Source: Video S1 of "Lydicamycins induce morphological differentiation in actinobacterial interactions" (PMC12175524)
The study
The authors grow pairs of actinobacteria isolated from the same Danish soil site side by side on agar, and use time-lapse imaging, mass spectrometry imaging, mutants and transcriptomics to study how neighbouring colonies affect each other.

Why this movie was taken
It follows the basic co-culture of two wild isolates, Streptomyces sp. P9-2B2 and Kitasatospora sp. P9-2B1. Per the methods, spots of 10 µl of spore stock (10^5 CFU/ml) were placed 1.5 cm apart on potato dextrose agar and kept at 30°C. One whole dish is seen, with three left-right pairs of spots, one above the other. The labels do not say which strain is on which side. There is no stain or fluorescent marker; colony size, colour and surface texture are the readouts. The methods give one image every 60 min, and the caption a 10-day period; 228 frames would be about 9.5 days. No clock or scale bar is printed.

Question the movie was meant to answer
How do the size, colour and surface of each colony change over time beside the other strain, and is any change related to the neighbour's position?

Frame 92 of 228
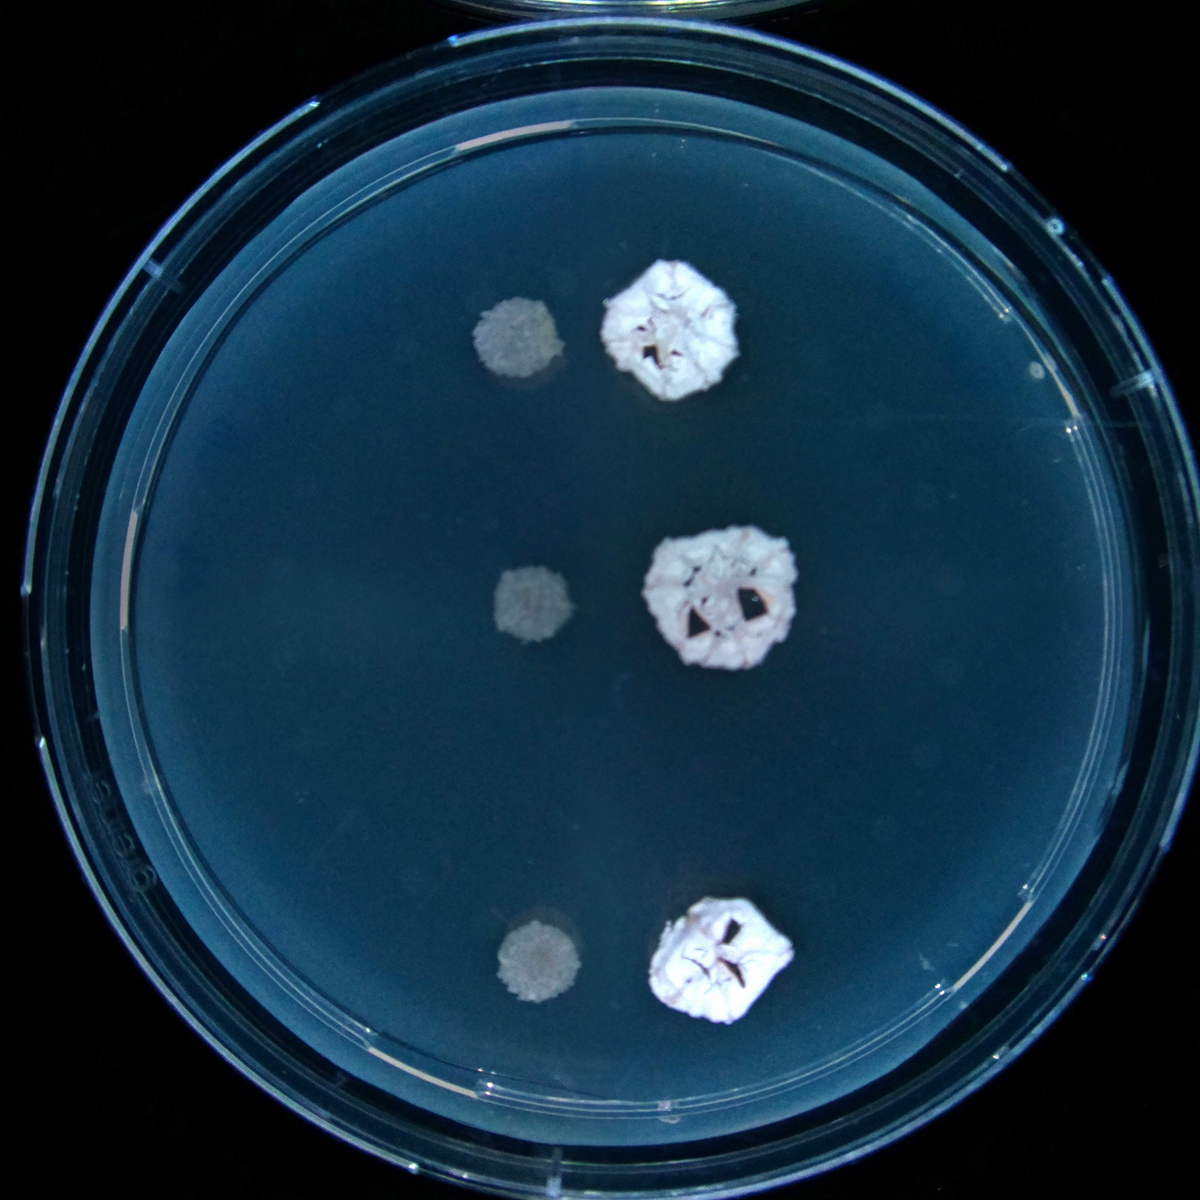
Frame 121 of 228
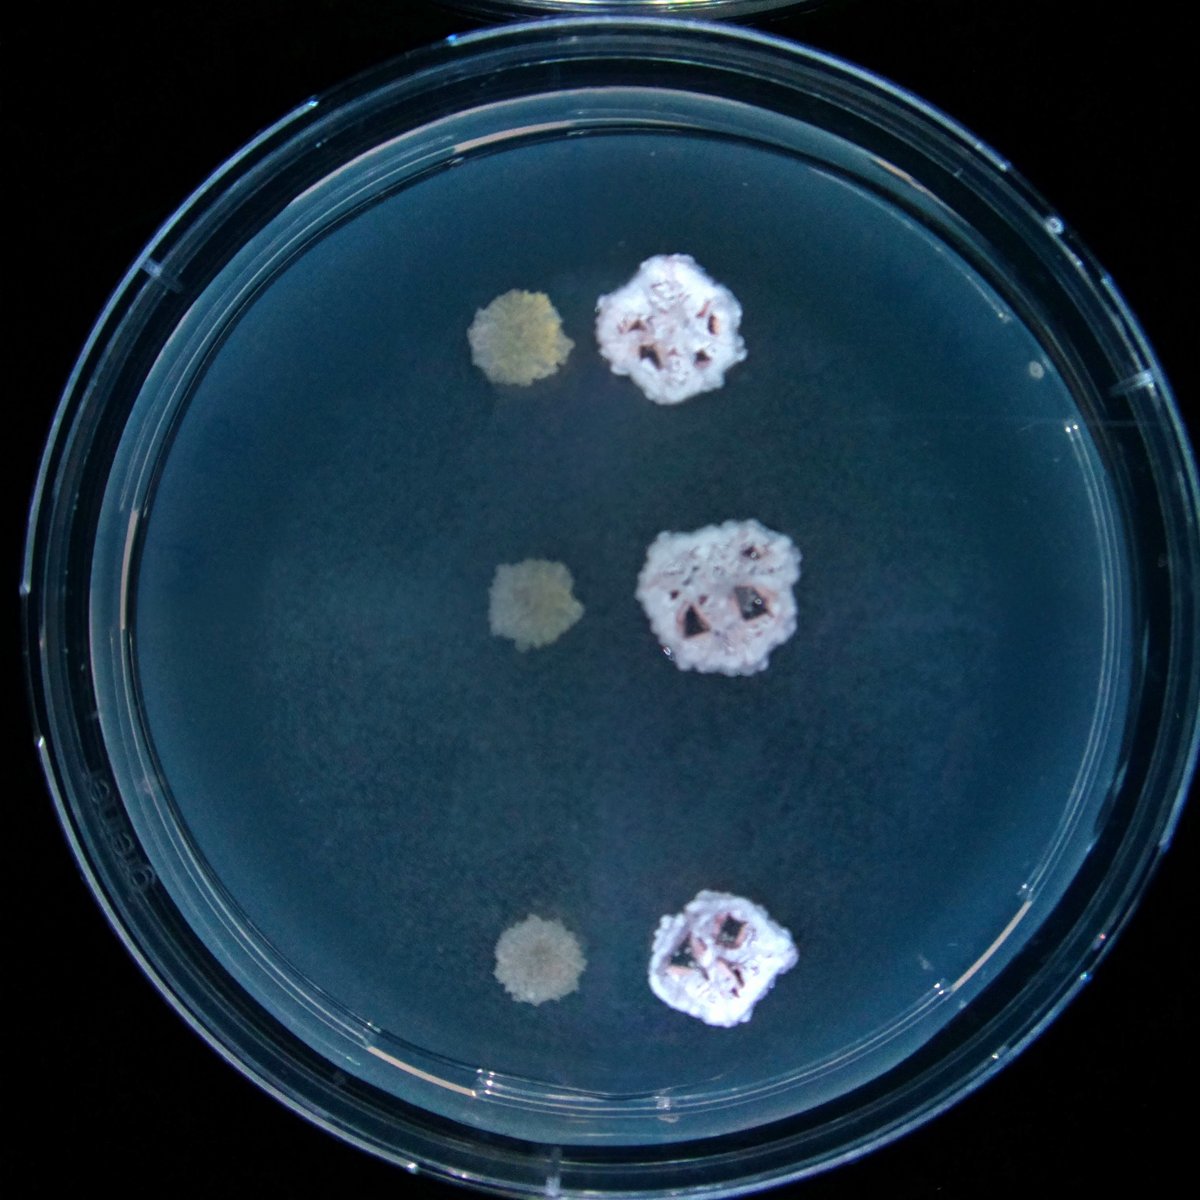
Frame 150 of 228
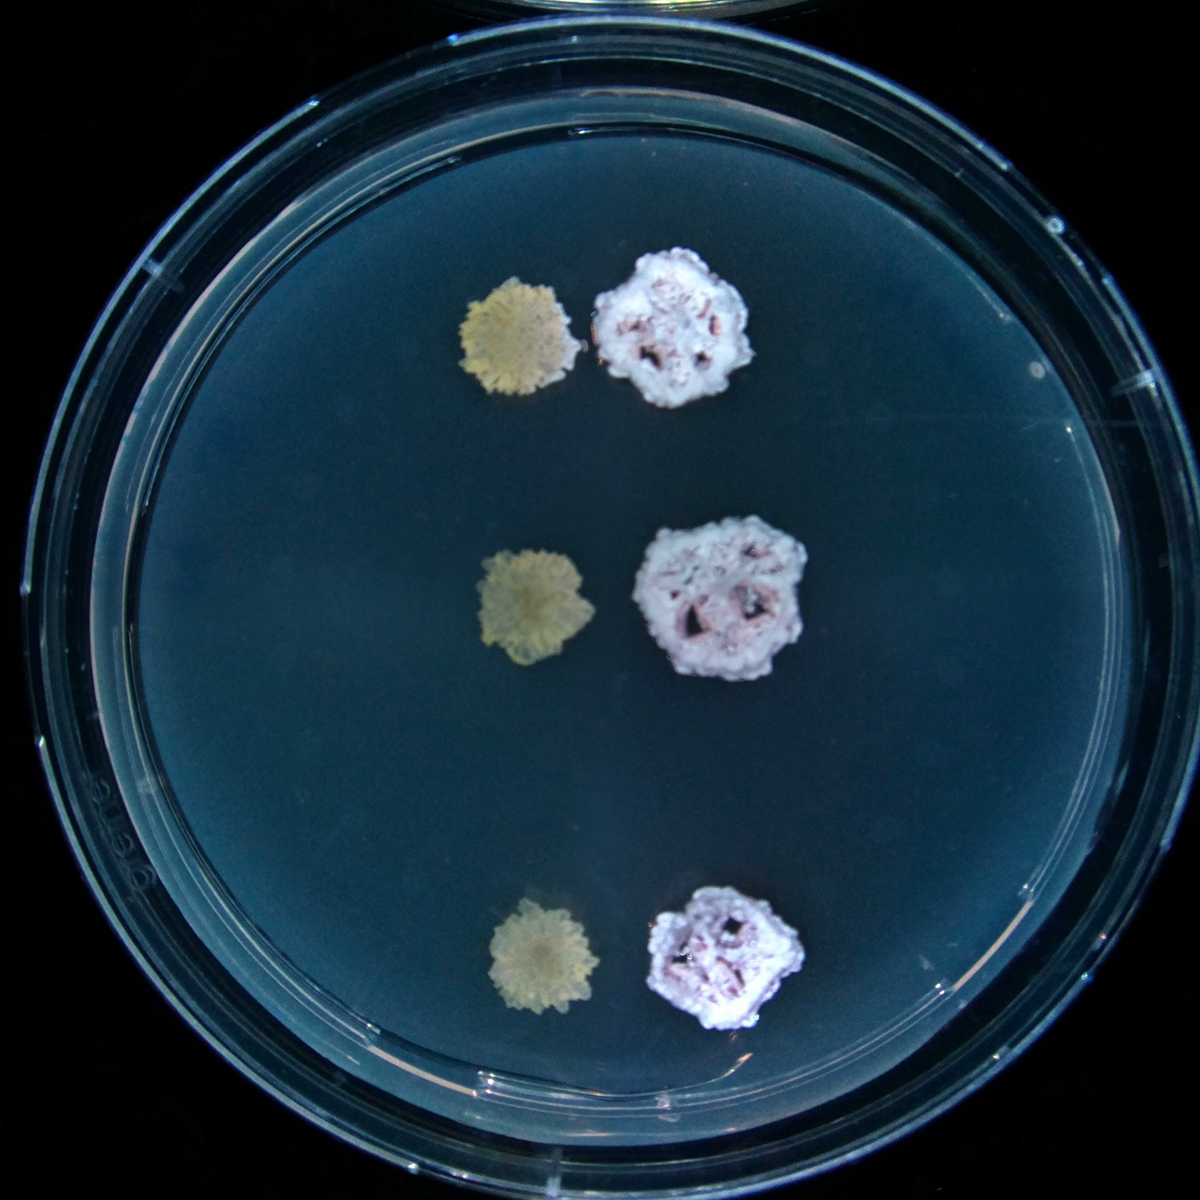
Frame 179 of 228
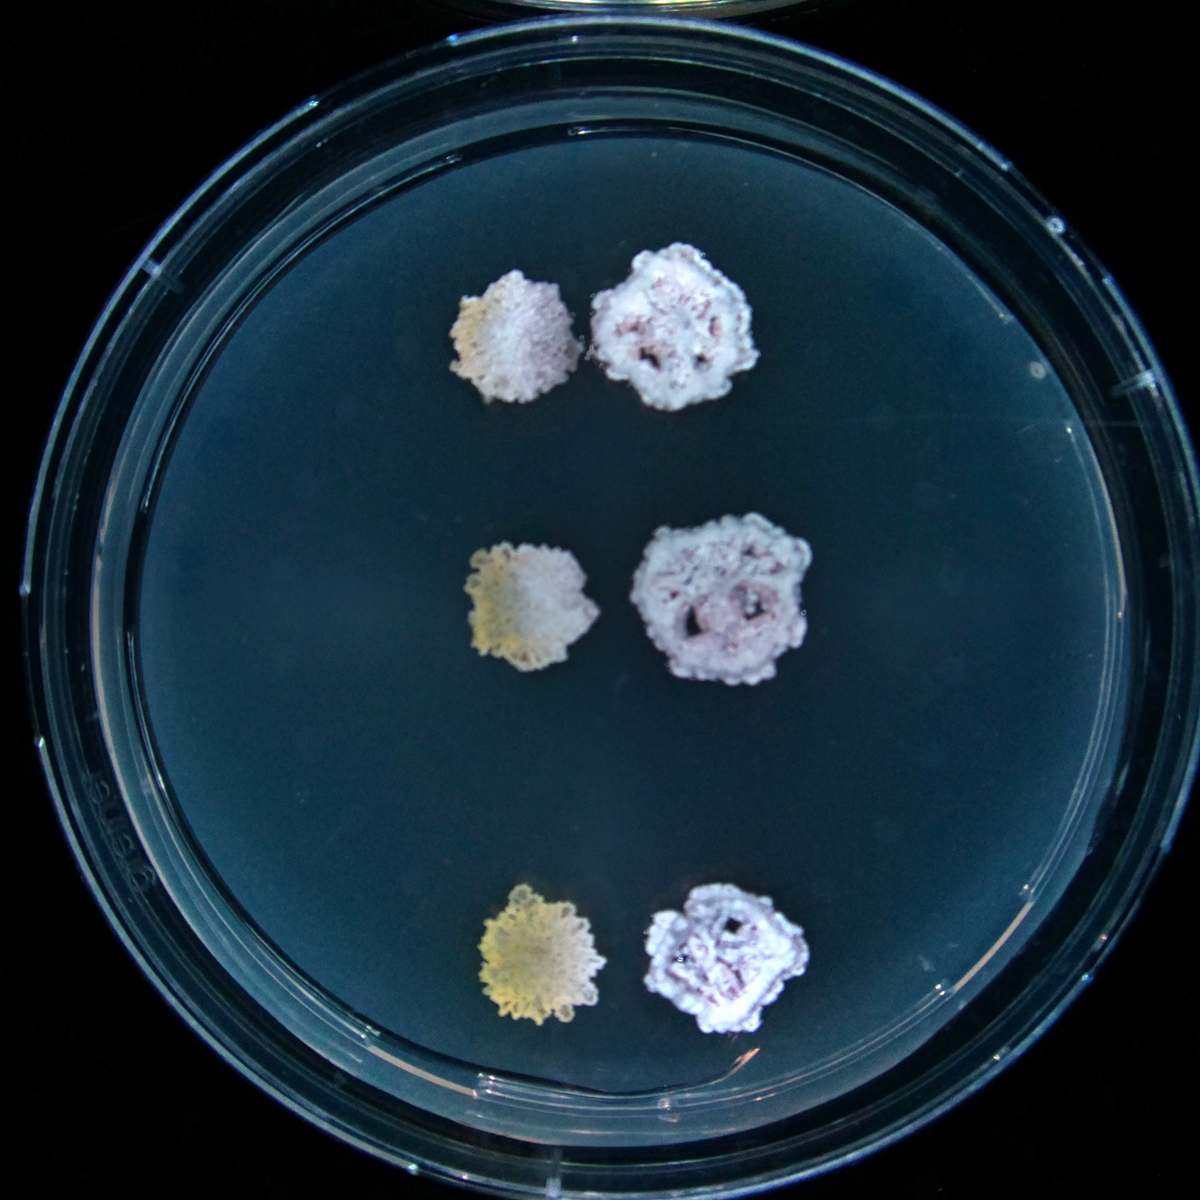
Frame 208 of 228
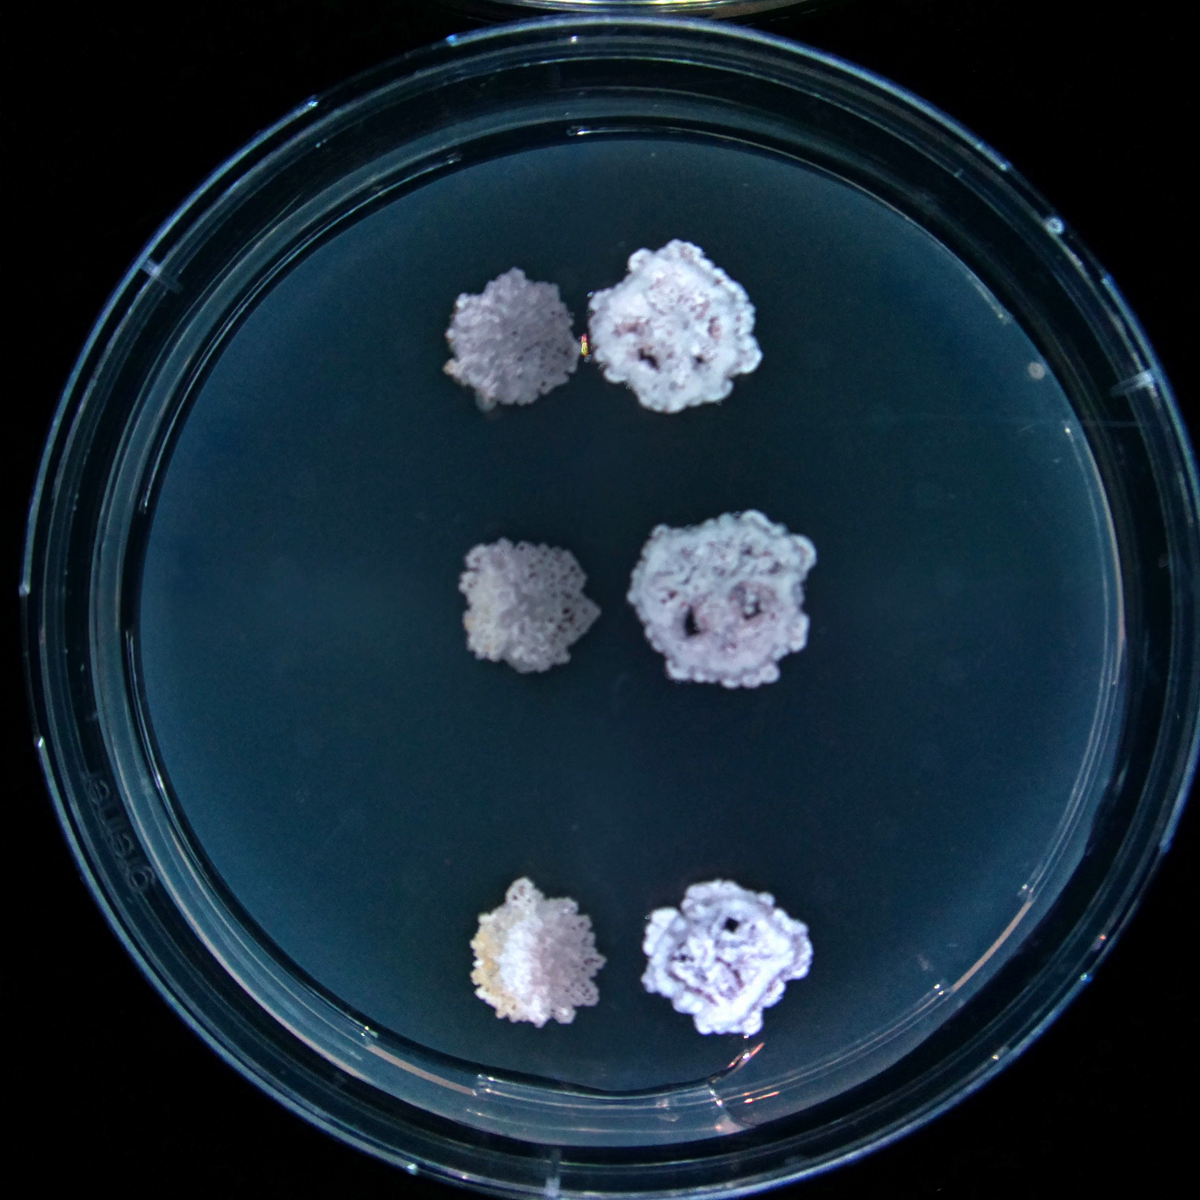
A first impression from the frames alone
Yellow pigment, pale cover and grey cover each cross the colony from the neighbour's side. Seen: each left-hand colony turns yellow, then pale, then grey, and each step starts on the side facing the partner. The closest (upper) pair leads at about 90, 145 and 172 h. The middle follows at about 105, 157 and 181 h, and the lower at about 115-125, 171 and 197 h. The right-hand colonies show no matching bias. Established: colour and powderiness in these bacteria usually track pigment, aerial hyphae and spores. Inference: the partner advances or induces its neighbour's development through the agar, by a secreted compound, a pH change or nutrient depletion. Per the notes, the companion movies argue against a fixed gradient across the dish and implicate lydicamycin, or something depending on it, in the later steps.

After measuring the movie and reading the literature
Neighbour's side turns yellow, white, then grey first
In all three colony pairs filmed, a soil bacterium's colony turns yellow, then white, then grey in bands that start on the side facing a neighbouring Streptomyces and cross to the far side in about a day, which is what the source paper already reports.

What the movies cannot test comes first: none shows the Kitasatospora alone, a rescued mutant or pure lydicamycin, so the cause rests on the paper's experiments and one mutant pair.

The left-hand colonies of Video S1 pass through yellow, pale and powdery, then grey. In 3 of 3 colonies each state begins on the side facing the neighbour. Timing every pixel confirms it: the earliest side lies 5-9 degrees from the neighbour in 9 of 9 colony-stage maps, and the far side follows by about 22-36 frames. Sampled drift after frame 70 is under one pixel, and the coloured glitch at frame 62 precedes everything. The partners whiten almost at once, without bias, in 3 of 3.

The effect follows the neighbour. In Video S2 the partner is on the left, and the related P9-2B3 changes from its left side in 3 of 3 pairs. Near-side white is visible in single pairs with S. coelicolor M145 and M1146, but my M1146 measurement found no direction. Streptomyces P9-2B4 shows no wave in 3 of 3 pairs. Beside the lydicamycin-deficient partner, the one P9-2B1 colony turns and largely stays yellow; small grey rim patches do appear, not facing the partner.

This supports a diffusible product, chiefly lydicamycin, driving the pale and grey stages. Yellow differs: it occurs beside the mutant and in monoculture, and beside the mutant is weakly earlier on the near side, so something other than lydicamycin may direct it.

The finding is not new. The paper states three phases from the edge closest to P9-2B2: yellow pigment, white aerial hyphae, greenish-grey spores. Fig 1 shows the bands and loss with distance, Fig 2 lydicamycins in the sporulated zone, Fig 5 the mutant and monoculture. Pure lydicamycin induced sporulation, though more slowly.

Two details go slightly further. Distance alone does not order the pairs: middle and lower gaps are equal, yet the middle, with the larger partner, yellows about 14 frames sooner. And stage lags hardly vary within a colony: yellow to pale is 49-53 frames in P9-2B1. A local clock would do this, but so would parallel fronts. Against a fixed clock, P9-2B3 lags are 44 frames beside a small partner and 30-32 beside large ones, and yellow beside the mutant does not lead on. These are modest leads from six colonies on two dishes.

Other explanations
1) Fixed gradient across the dish (light, drying, heat): about 2%. For: pairs differ in timing. Against: direction reverses in S2, 1-28 degrees from the partner in 9 of 9 maps; partner whitening is unbiased in 3 of 3.
2) Nutrient depletion or pH change by the neighbour without lydicamycin: about 7% as main cause of the pale/grey waves, perhaps 40% for the yellow direction. For: yellow occurs without lydicamycin and is weakly earlier on the near side beside the mutant (b* 15.6 vs 7.0 at frame 30; direction 4 degrees, R2 only 0.31, one pair, uneven agar colour). Against: the mutant neighbour grows but no pale/grey wave follows; pure lydicamycin induces sporulation.
3) Intrinsic development with the neighbour irrelevant: about 1%. Against: the paper's monoculture plate stays yellow.
4) Imaging artefact: below 1%. For: glitch at frame 62 and hazy frames. Against: nine maps agree at low drift.

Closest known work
PMC12175524 (source, opened): the nearest; same observation, stages, direction and cause. What is left as new is only the position-by-position timing. The source also cites goadsporin and desferrioxamine E as earlier sporulation-inducing metabolites (those papers not opened). PMC13061897 (opened, keyword passages only, which returned just references): by its abstract, sympatric Streptomyces co-cultures with phenotype changes and siderophore ecology; no positional wave seen in what I read. PMC8510531 (abstract only, not opened): contact between species changes pigmented antibiotic production in S. coelicolor.

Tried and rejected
First S2 and S6 maps and the S2 mid/low and S6 kymograph rows used wrong colony centres; they scattered 10-107 degrees from the partner and were discarded and redone with corrected centres in a check. The near/mid/far spots for S2 middle and lower in a check had the same fault. The S5 plane fit gave no direction (R2 0.02, near and far both frame 86) although frames 85-100 look one-sided, so S5 counts as seen by eye only. Edge-gap segmentation failed once colonies greyed (main frames 160 middle and 220); only early gaps are used. Distance alone as the cause of pair order was rejected. S7 and S8 (partner monocultures) were not opened: no receiver, and the movie limit was reached.

